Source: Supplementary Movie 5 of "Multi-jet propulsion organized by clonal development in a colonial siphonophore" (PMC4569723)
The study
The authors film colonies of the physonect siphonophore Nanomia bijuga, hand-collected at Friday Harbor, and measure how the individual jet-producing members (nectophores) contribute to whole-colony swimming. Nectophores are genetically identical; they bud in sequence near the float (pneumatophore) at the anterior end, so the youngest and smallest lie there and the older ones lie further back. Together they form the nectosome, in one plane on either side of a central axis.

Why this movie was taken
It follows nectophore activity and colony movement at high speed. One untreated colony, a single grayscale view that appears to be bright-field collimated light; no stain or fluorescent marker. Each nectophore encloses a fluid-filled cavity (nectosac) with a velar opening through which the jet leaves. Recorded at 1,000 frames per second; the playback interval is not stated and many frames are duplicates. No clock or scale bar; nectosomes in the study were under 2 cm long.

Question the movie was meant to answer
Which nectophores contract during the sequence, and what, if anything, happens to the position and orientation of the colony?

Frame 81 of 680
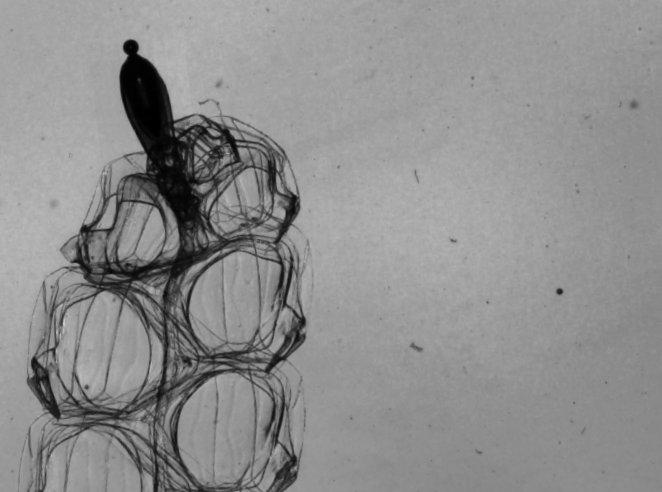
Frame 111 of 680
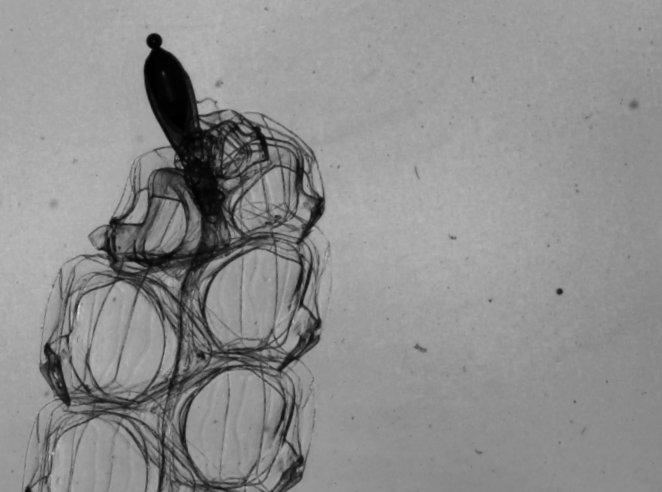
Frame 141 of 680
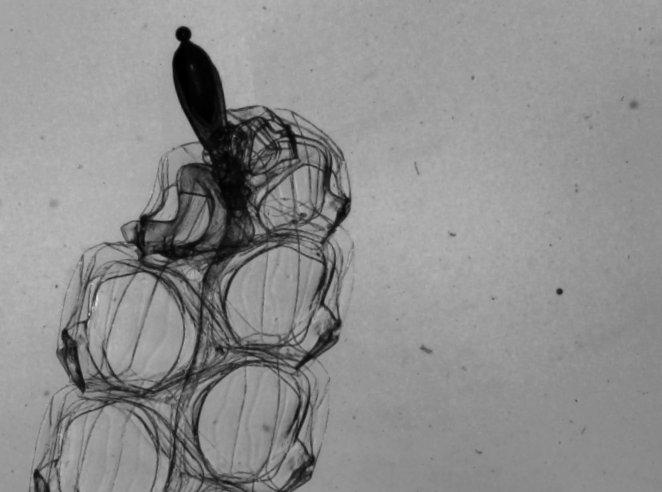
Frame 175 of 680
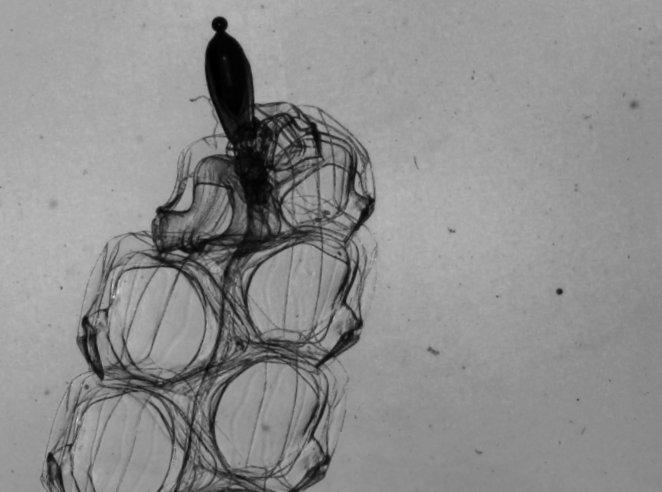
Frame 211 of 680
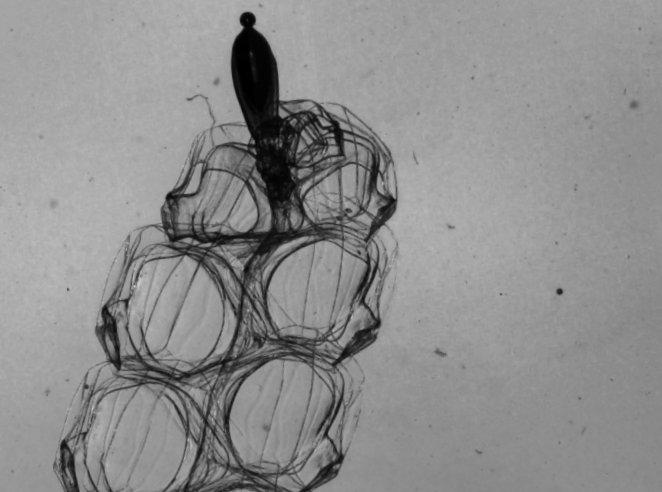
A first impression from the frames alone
One small anterior nectophore fires twice while its anterior partner and the older bells stay rounded. Frames show the same bell evert its velum and squeeze in about 25-155 and again in about 370-475. The partner at nearly the same level on the other flank never squeezes, and neither does any older bell clearly in view. The nectosome turns about 45 degrees away from the firing member. Genetically identical, physically joined bells are therefore recruited by both side and position. Inference: small size is offset by a long lever arm, so budding order could assign a steering job. Stem nerves could address individual bells, or this bell could have its own rhythm. Selective firing in turns is reported in other Nanomia work, but the exact repeat without spread to the partner is the key evidence here.

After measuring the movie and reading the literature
One front swimming bell turns the whole colony
A single swimming bell near the front of this jellyfish-like colony squeezes twice while the five other bells that could be measured stay relaxed, and during each squeeze the colony swings faster away from it; this is what the source paper reports and plots.

What this movie cannot test comes first: the jet is invisible, nothing was silenced, and the rear bells are out of frame for much of the clip. Their silence, and the cause of the turn, rest on the paper and on timing.

What is seen: one of six measured bells, on the left just below the float, pushes out its velum and squeezes twice. I registered the movie on the rear bells so that the turning colony stood still (lowest correlation 0.992). The left front bell then darkens by 51 and 46 grey levels. Its partner changes by 3 and 1, and the other bells fully in view by about 1 or less. The partner did change in a fixed box in step with the squeezes, but followed locally it is only pushed sideways and keeps its outline. The same tracking does find a real contraction: the equivalent small bell in Movie 1 darkens from 105 to 57. It is thus a kind of bell that can fire, though I cannot show it is the same animal.

The colony turns 45 degrees away from the active bell. In both of two squeezes the turn speeds up, peaking at frames 113 and 431 and nearly dying away before the second. A fixed speck in the background does not move. About half of the angle falls between and after the squeezes, probably coasting. The active bell is the larger of the front pair, so it is probably not the youngest. None of the four other movies repeats a lone-bell turn.

The biology is already published. Figure 4 is this sequence; text and caption say that all others are inactive. Figure 3 gives the lever-arm and torque argument that the reader inferred, and Supplementary Figure 3 says that turns often involve one apical bell. A follow-up found turns made by pulsing a single apical bell, at a mean 104 degrees per second, near my estimated peaks of 112-125.

The step from 'this bell fired twice' to 'bells are recruited by side and position' is only partly supported. A recent stem-nerve study holds that asynchronous beats generally arise spontaneously, probably from a pacemaker in the bell itself, with a barrier to spread. Two beats in one colony cannot separate local rhythm from addressed command. Why neither beat spread remains open, and needs electrical recording.

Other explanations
1) Off-screen posterior bells drive or help the turn: about 5%. For: they are out of frame until late, so this cannot be excluded from the movie. Against: both bursts start with L1 (frames 39-41; trough 371 then threshold 379), posterior lever arms are short, authors report inactivity. 2) Partner contracts weakly too: under 3%. For: fixed-box correlation and a detrended 5-level change in step. Against: local tracking, unchanged outline, and a 48-level fall when such a bell really contracts in Movie 1. 3) Partner too immature to contract, as full explanation: about 5%. For: smaller, probably younger. Against: the equivalent bell contracts in Movie 1, but that this is the same animal or stage is unproven. A milder bias by size or stage remains open. 4) Camera drift, splice or display artefact: under 1%; speck static and registration above 0.99. 5) Tank flow or siphosome drag: about 2%; would not give two rate peaks tied to L1.

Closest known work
PMC4569723 (source, opened): same sequence, same mechanism, same lever-arm and age argument. PMC6784285 (2019, passages opened): N. bijuga turns made by pulsing a single apical nectophore; mean angular velocity 104 +/- 41 deg/s, near my 112-125 deg/s peaks; differs only in more colonies (21 sequences of turns and reversals, 16 colonies). Left as new after these two: only per-bell quietness numbers for one clip. PMC13327542 (2026, N. septata, passages opened; formerly N. bijuga, Friday Harbor): nectophores swim endogenously, a facilitation barrier in the stem is discussed, and nerve tracts may stop a local swim becoming colony-wide; the passages I read do not analyse one-sided turning beats. PMC11095445 (salp chains; search listing only, not opened): torque from oblique zooids, no single-zooid recruitment in its abstract.

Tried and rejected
Partner co-contraction, suggested by a fixed-box correlation dip and a small detrended dip, rejected after local tracking and the Movie 1 positive control. Partner immaturity as full explanation, disfavoured. Camera motion or splices. Pivot estimates are off axis and drift between windows because translation is mixed in, so neither support nor test the paper's assumed axis at the nectosome base. Lagged correlations rest on two beats and are not used as evidence: rotation rate leads the degree of contraction by 22 frames (r 0.88) and lags the rate of contraction by 34 (r 0.78). Two detrending attempts failed on edge NaN frames and were redone.

